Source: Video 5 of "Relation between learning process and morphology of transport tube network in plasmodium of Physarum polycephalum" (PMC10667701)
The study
The authors give plasmodia of the slime mold Physarum polycephalum a new agar bridge each day, with or without the aversive chemical quinine, and ask how the network of transport tubes (veins) relates to habituation.

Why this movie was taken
It is the control (no quinine in the bridge) for a Day 5 test, after four days of daily bridges. Left: intact start block. Right: cutoff; before the test the plasmodium on the start block was scratched with a spatula in a Y-shape to disconnect its tube network, then given time to heal. In each panel the start block carrying the plasmodium is at the bottom, the square plain agar bridge in the middle, and the goal block at the top. Start and goal are round agar blocks containing oat-flake extract. Transmitted yellow light (about 580 nm), grayscale, no fluorescent marker; one image every 5 min. The printed clock is stage time in minutes, from -45 to 850. Scale bar 5 mm.

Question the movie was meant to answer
Does cutting the tube network beforehand affect how the plasmodium behaves on a bridge without quinine?

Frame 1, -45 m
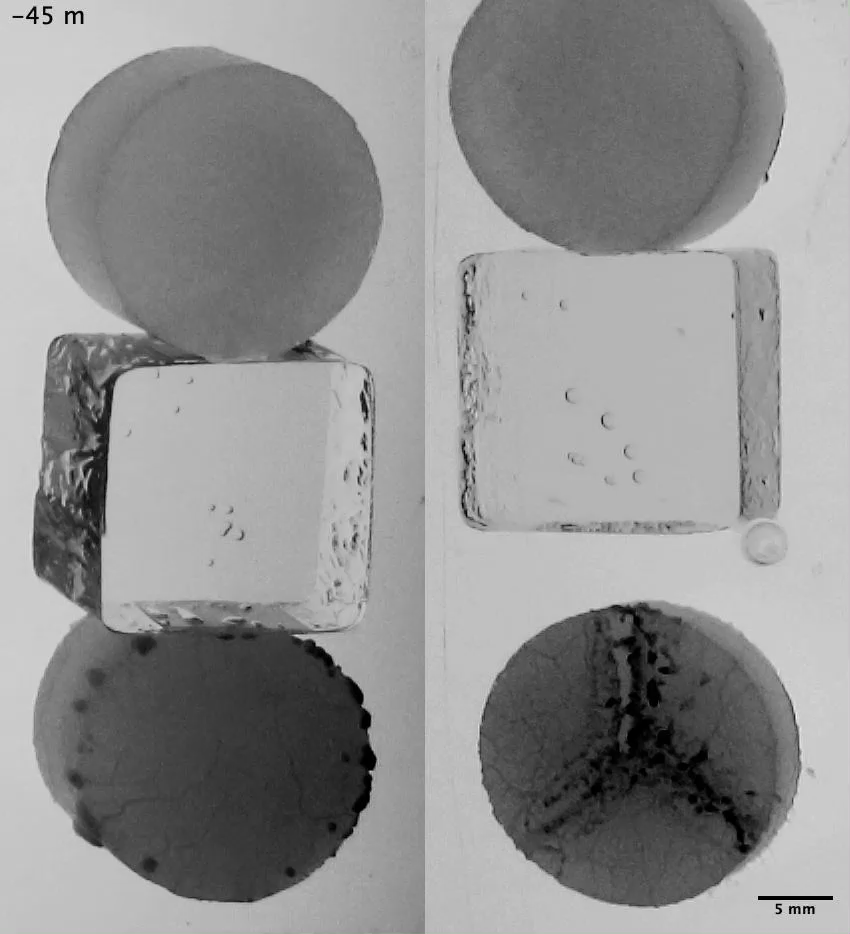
Each start block carries a Physarum plasmodium, a single giant multinucleate cell whose veins act as both plumbing and pump. In Physarum generally, actomyosin in the gel-like cortex contracts rhythmically, roughly every one to two minutes, and drives the fluid endoplasm back and forth. That flow carries cytoplasm, nutrients and signals to the advancing front, and veins carrying more flow tend to thicken. Frames 5 min apart cannot resolve these pulses, but they can follow growth and vein remodelling. The test asks whether a cell whose network was cut crosses plain agar toward oat extract differently from an intact one.

The intact plasmodium covers its block as a thin sheet with a few faint, branching veins and has gathered cytoplasm into thick, dark lobes along its rim, probably incipient fronts. Its block already meets the bridge. The cut plasmodium is split into three sectors by the Y-shaped wound, each keeping fine veins. Dark clumps line the wound, probably protoplasm that spilled and was resealed by new membrane, or cytoplasm gathering to heal; one frame cannot say whether flow has reconnected across it. Its block still stands apart from the bridge, so it cannot yet cross. Neither plasmodium is visible on its bridge or goal block.

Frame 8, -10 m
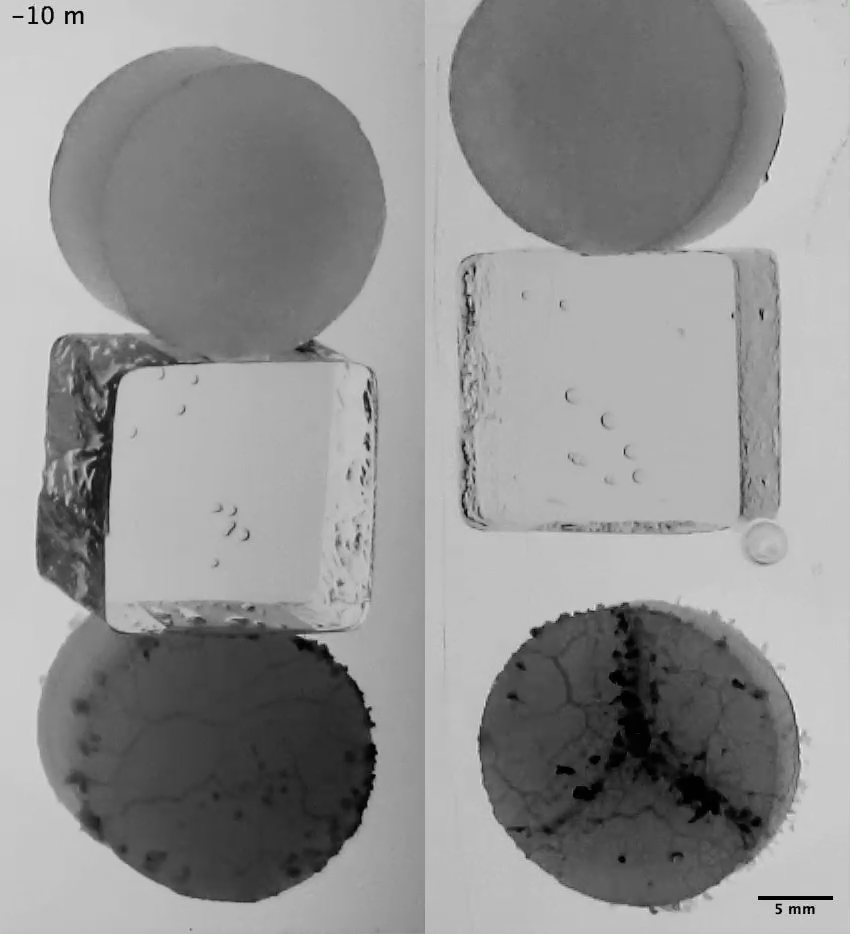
The cut plasmodium is sealing its wound and rebuilding transport within its sectors. Within about 15 minutes, thick protoplasm closes the bare gap in the arm nearest the bridge. Dense masses then gather at the junction and partway along the lower-right arm, while the lower-left arm fills only in patches. In Physarum generally, new membrane seals such cuts quickly and touching pieces of one plasmodium can fuse, so continuity is probably returning here, though no vein can yet be followed across the wound. In the sector to the left, faint strands give way to a few thicker, branching veins, one running toward the junction, as expected if flow concentrates in favoured channels. Thick lobes swell at that sector's rim by -30 min and shrink again within about 10 minutes, so healing does not stop exploration.

The intact plasmodium's veins also become more distinct, while its large rim lobes give way to a finer, ragged fringe and dark clumps appear inside, suggesting cytoplasm is being redistributed. Neither plasmodium has visibly entered its bridge, and the cut one's block remains separated from it.

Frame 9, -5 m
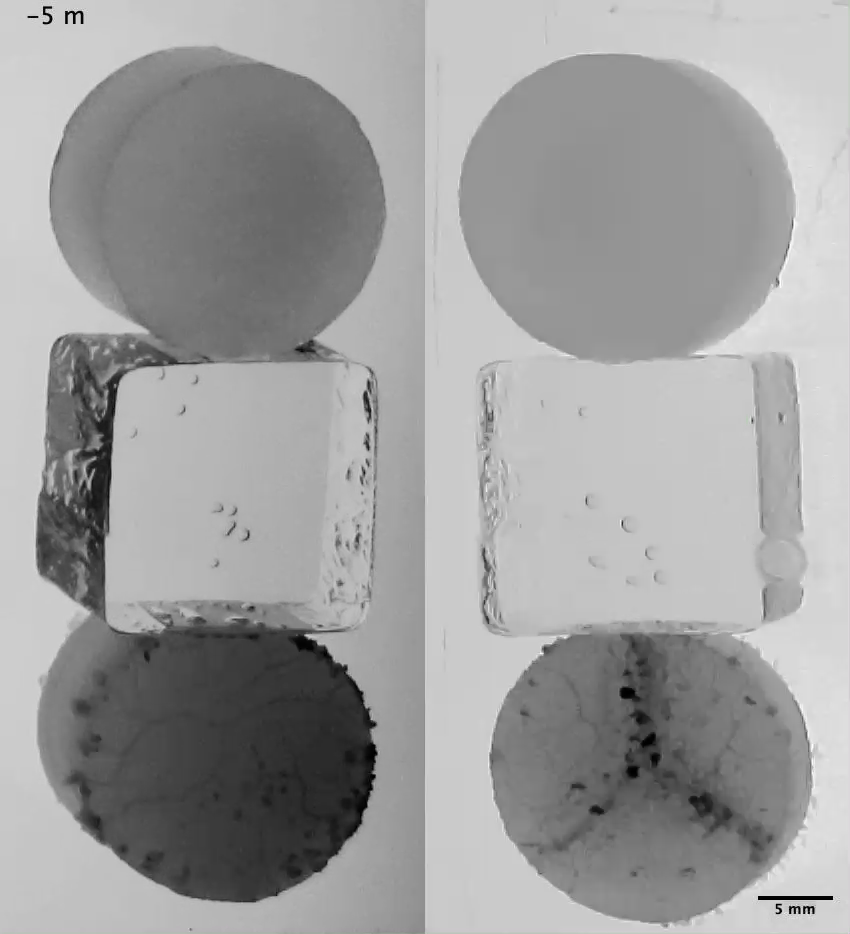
The cut plasmodium can now reach the bridge: its start block meets the plain agar, whose far side already touched the goal block. The experimenter made this contact by bringing the blocks together; the cell did not grow across the gap. The healing wound arm ends at this contact, so the two sectors beside it are best placed to enter first, though neither has visibly done so. Any attractant from the oat extract would still have to diffuse through the agar, so an immediate directed response is unlikely.

The wound protoplasm looks thinner and the veins fainter, but this panel is brighter in this one frame, so neither can be read as dispersal or vein loss. The main vein in the left sector persists, and no vein can be followed across the wound.

The intact plasmodium shows no clear change and has not visibly started across its bridge.

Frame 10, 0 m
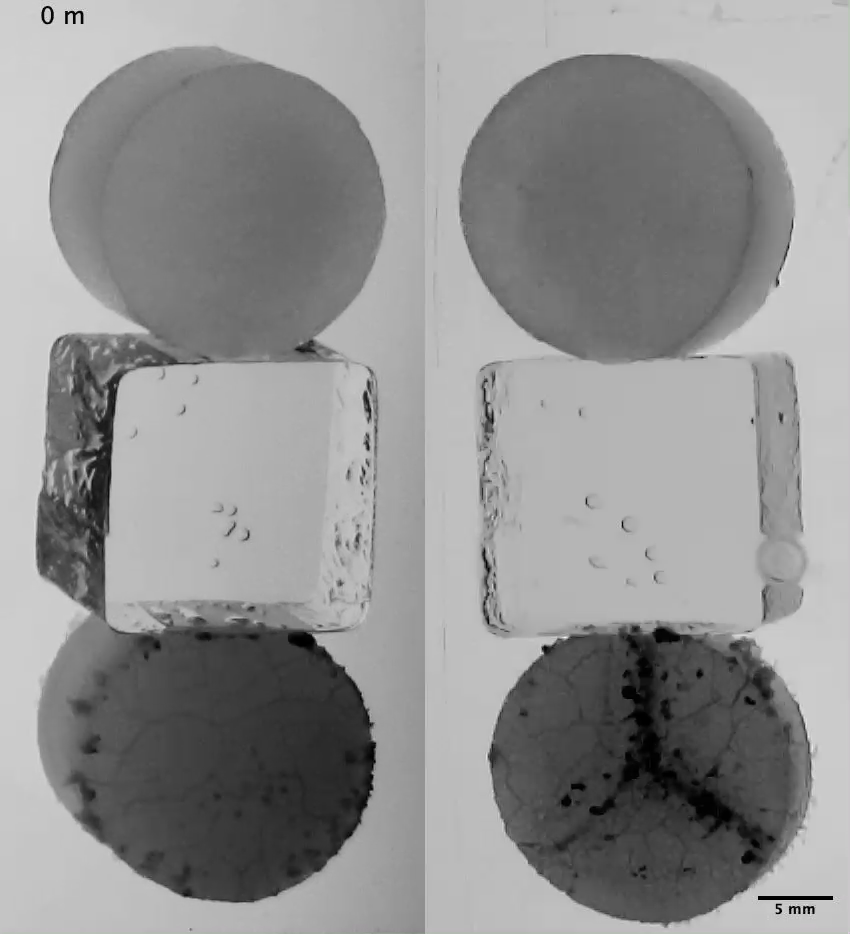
The cut plasmodium is gathering cytoplasm where it meets the bridge. Within 5 minutes a dense new lump forms at the contact, just beside the wound arm, and lobes swell along the nearby rim of the right-hand sector. The lump is probably an incipient front, filled by endoplasm pushed in as the cortex contracts elsewhere, but it has not visibly spread onto the agar. Contact with fresh, moist agar could explain this without any oat signal having arrived yet.

Each sector now shows a branching vein network, and protoplasm fills the wound arms nearly continuously, but no vein clearly crosses the wound.

The intact plasmodium begins the same step at two places along its bridge contact: the ragged mass at the bridge corner becomes more compact and a second small dark clump appears farther along. It too has not visibly advanced.

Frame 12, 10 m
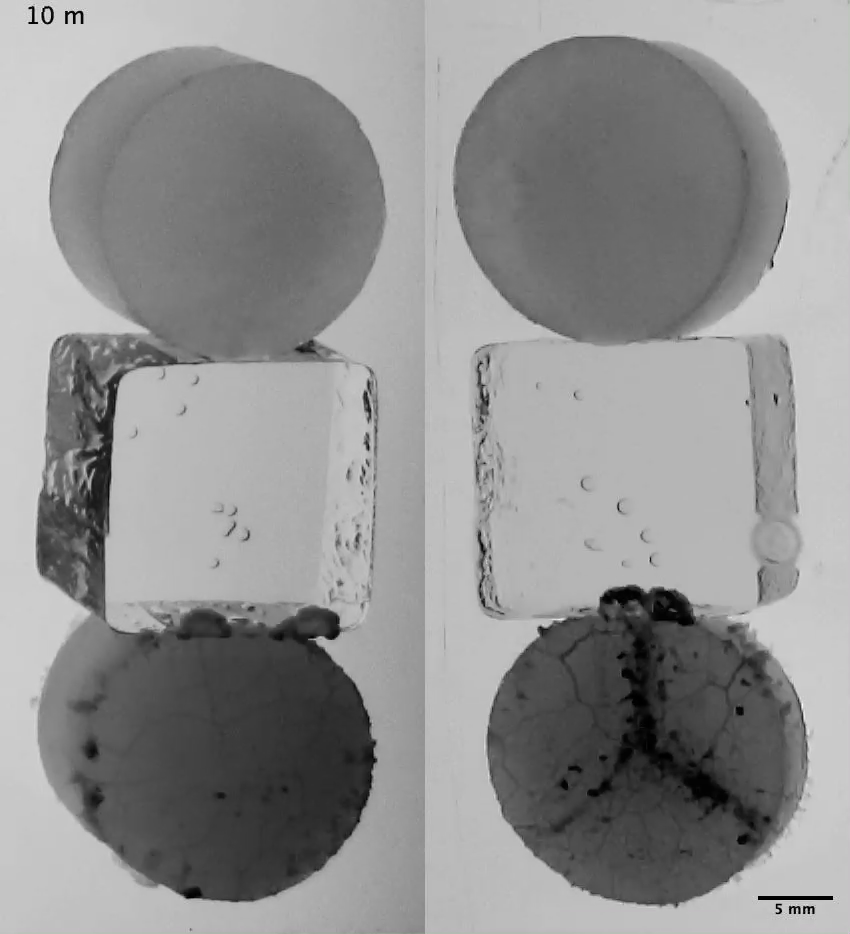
Both plasmodia are now moving onto the plain agar. Each pushes out two lobes that are only bulges at 5 min, then spread 1 to 2 mm onto the bridge by 10 min. Cortical contraction probably drives endoplasm into these softer fronts faster than it drains back. Several lobes have a darker margin and a paler interior, as expected of a front that keeps its thickest protoplasm at the edge.

The cut plasmodium's lobes flank the end of the wound arm, confirming that the earlier lump was an incipient front. The vein in its left sector is darker and curves toward this contact, so it probably carries supply to the front, though no vein can be followed into the lobes. The sectors may be feeding them separately. In the intact plasmodium, a faint strand now runs toward one lobe while clumps along the rim on the bridge's corner side shrink, suggesting redirected flow.

The matching entry times do not compare readiness. The intact plasmodium had met its bridge for at least 55 minutes and the cut one for only 15 to 20, and the two panels may have been lined up when edited. Progress after entry is the fairer comparison.

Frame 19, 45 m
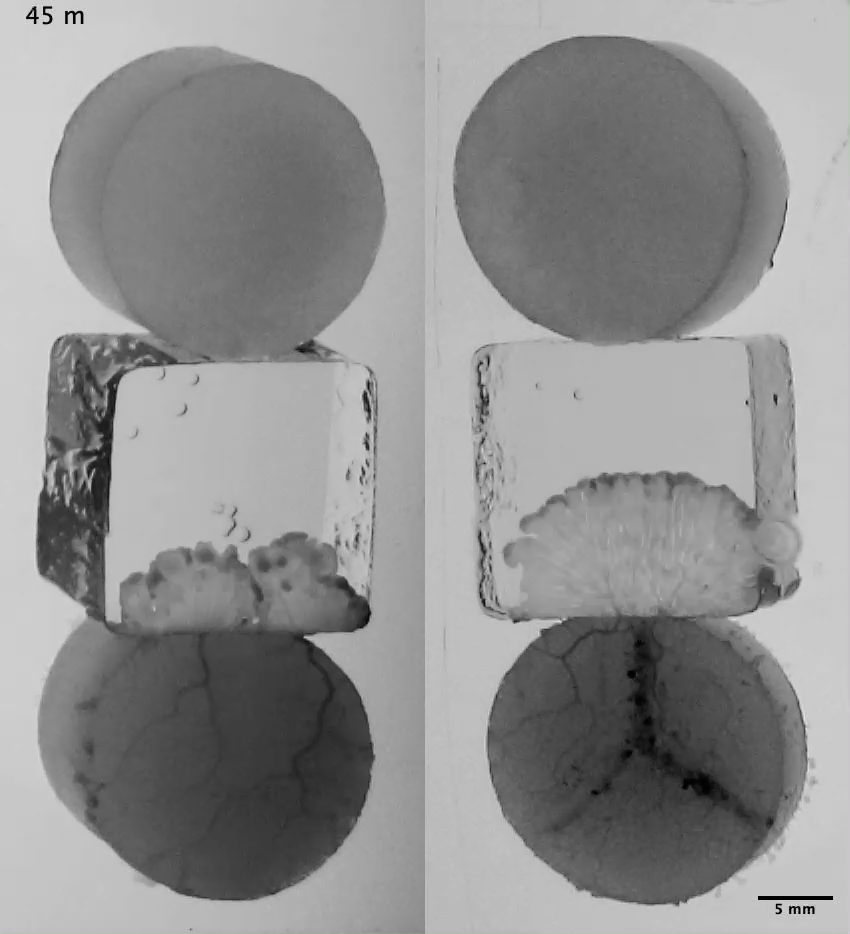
Both plasmodia are shifting cytoplasm from their start blocks onto the bridge, and the cut one is now ahead. Its two lobes merge by 15 min into one fan, which loses its thick dark margin as it spreads into a thin sheet and reaches about halfway across, at about 0.23 mm/min. If the lobes came from different sectors, as their positions suggest, their merger would give those sectors a connection that bypasses the wound. Veins from both sides of the wound arm converge on the fan's base, where short branches and radial streaks appear, probably young flow channels. The sector farthest from the bridge briefly pushes lobes out at its own rim at 15 to 25 min, then draws them in, perhaps because its cytoplasm is being pulled toward the bridge.

The intact plasmodium keeps two lobed fronts with a cleft between them and covers about a third of its bridge, at about 0.14 mm/min. Two veins thicken strikingly, each leading toward one front, consistent with flow reinforcing its own channels.

Rim lobes and many clumps shrink on both blocks by the end, so retraction elsewhere probably supplies these fronts. Cutting has not slowed this plasmodium, but one pair cannot show that it speeds crossing.

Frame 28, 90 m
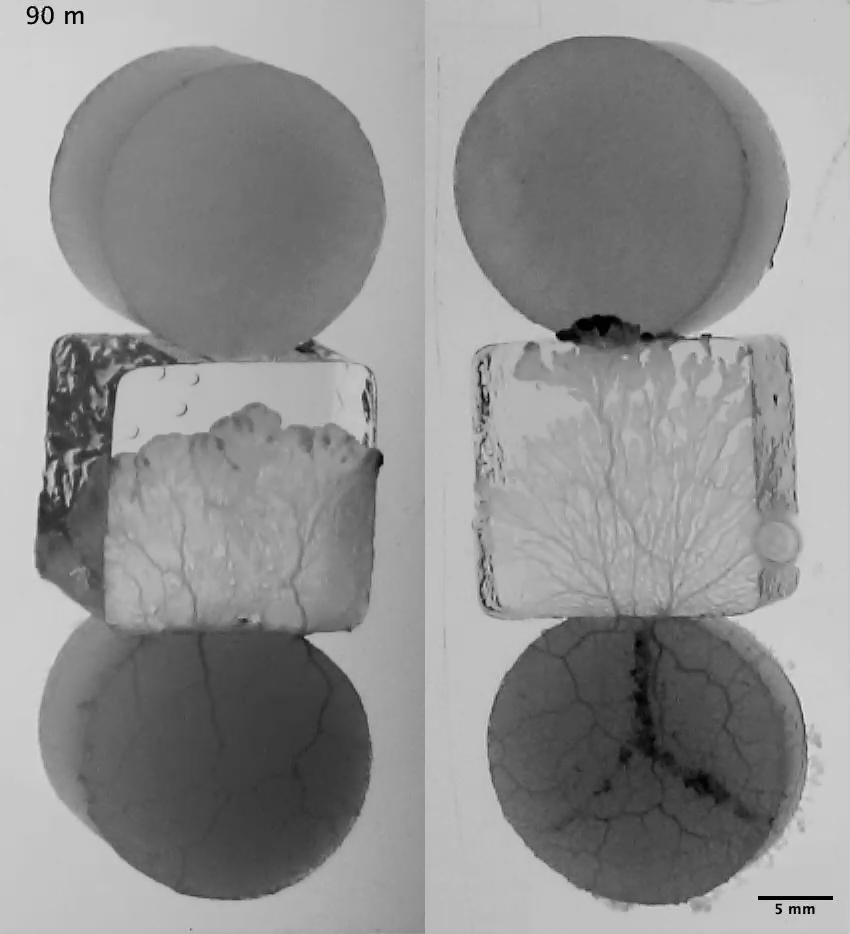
The cut plasmodium has reached the oat-extract block and is gathering cytoplasm there. Its front touches the goal edge at about 85 min, and 5 min later dense protoplasm piles up at the contact. In Physarum generally, attractants raise local contraction frequency and soften the cortex, drawing endoplasm in. Behind the front, its sheet breaks into a tree of veins with bare agar between the leading fingers, while one trunk darkens toward the goal: the cell is withdrawing material from poor ground and keeping the channels that feed its front. Veins sharpen in all three start-block sectors. One runs down the wound arm's right edge to the junction, while a branch of the far sector's tree reaches the other side about 1 mm away. Dense material hides the gap, so reconnection is likely but not shown.

The intact plasmodium's two fronts merge by 55 min into a broad, fuller sheet that covers about four-fifths of the bridge at its leading point. Its two start-block veins now continue onto the agar and branch toward the margin, so supply lines follow the advance.

The cut cell also moves faster, about 0.24 mm/min against 0.19 for the intact one, so its lead keeps growing.

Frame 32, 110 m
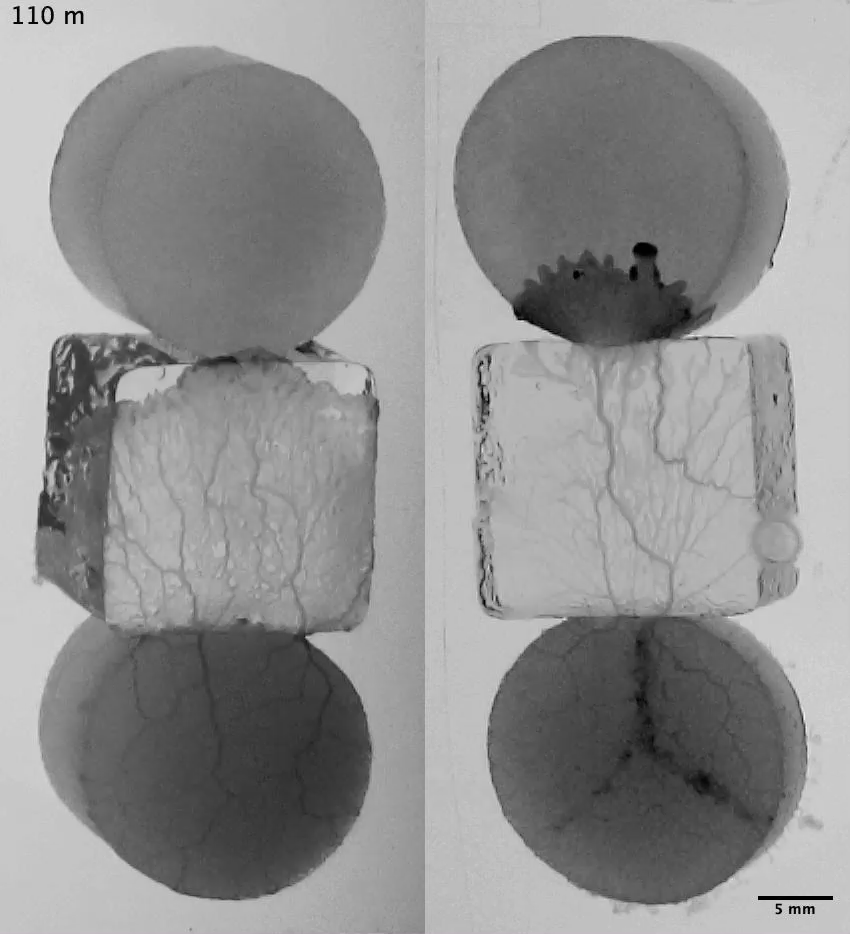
The cut plasmodium is moving its bulk onto the oat-extract block. Its pile at the contact becomes a dense fan within 5 minutes; by 105 min the smooth, thick rim breaks into finger-like lobes, and one with a dense tip pulls ahead, about 7 mm onto the block. The fan advances at roughly the bridge speed but is far thicker, so the cell probably delivers more cytoplasm there rather than simply extending faster. It is also pruning the bridge: most fine branches fade while the main trunk thickens and a second grows along a route draining one side, as expected if flow reinforces favoured channels. Wound clumps shrink, perhaps exporting their cytoplasm too.

The intact plasmodium reaches its goal by about 110 min, led by a dense lobe at the centre of its front. A new central vein branches from one trunk toward that lobe. Its sheet stays broad, without comparable pruning. Over the whole bridge it averaged about 0.17 mm/min against the cut cell's 0.23, so its later arrival reflects slower crossing rather than later entry.

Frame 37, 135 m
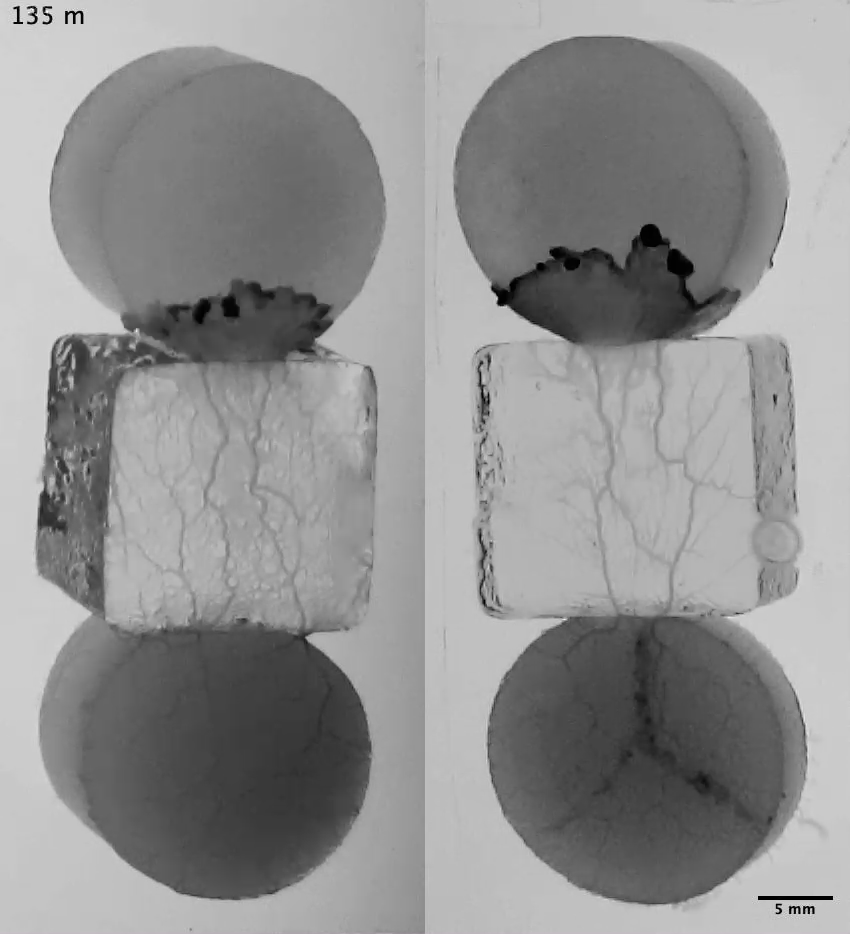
The intact plasmodium is now building its own thick fan on the oat extract and rerouting supply toward it. The fan grows about 5 mm onto the block in 25 minutes (roughly 0.2 mm/min) and breaks into dense-tipped lobes. Two central veins thicken up to the contact while the broad bridge sheet pales, so pruning now begins here too. Its central start-block trunk fades after about 120 min, probably because that route is drained or loses flow; vein contrast alone cannot separate these.

The cut plasmodium's advance stalls. Its leading lobe gains almost nothing between 115 and 130 min, its dense tip shifting as neighbouring fingers fill in, then moves about 0.6 mm in the last 5 minutes. Feeding in place, limited supply or slow reorganisation of the front could each explain the pause. On the bridge, the diagonal trunk thins while two more direct routes thicken, one from each side of the wound arm. Those sectors probably now supply the goal along largely separate channels, joined on the bridge, so delivery need not cross the wound.

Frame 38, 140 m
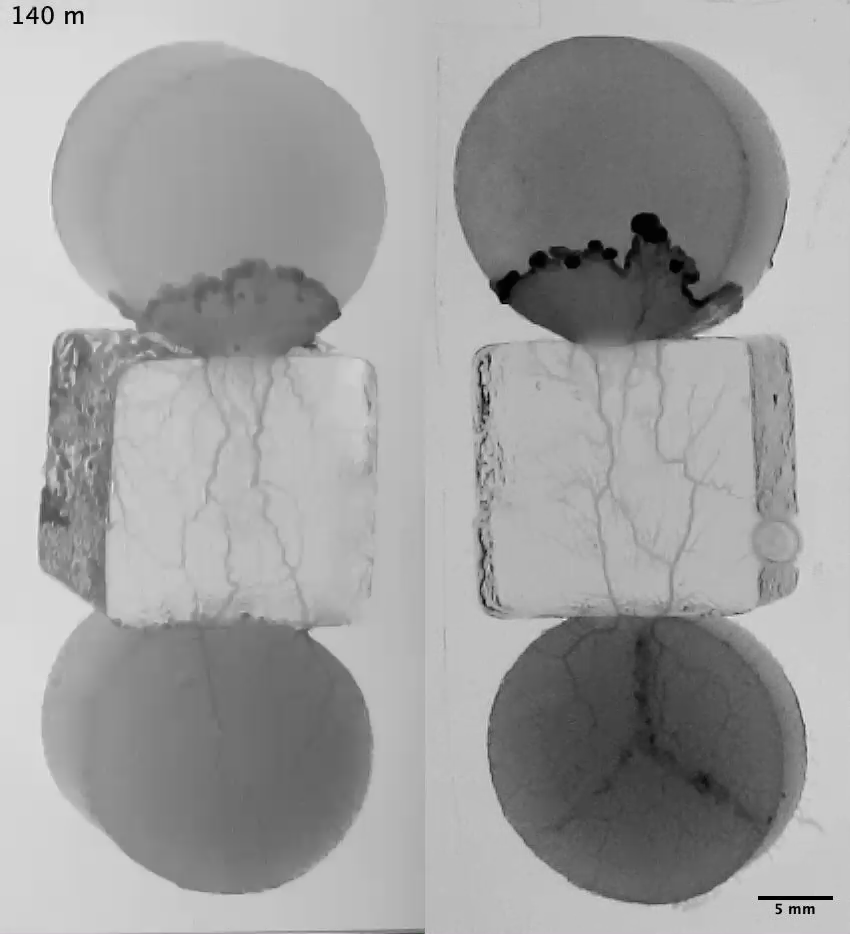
The cut plasmodium keeps pushing outward on the oat extract, so its recent stall looks more like a pause than settling to feed. Its leading lobe gains about 0.7 mm in 5 minutes, and a faint vein now runs from the contact toward that lobe. New dense lobes also swell along the rest of the rim, probably where endoplasm is pushed into softened cortex. The start block and main bridge veins barely change, so renewed growth needed no visible new connection across the wound.

The intact plasmodium's fan keeps spreading at 0.2 mm/min or somewhat faster, its centre now leading. On the bridge, one side vein now feeds into the neighbouring central route as its own upper course fades, consistent with flow concentrating into shared trunks. This panel is brighter in this one frame, so its paler lobes and the more visible start-block vein do not show a real change in vein filling.

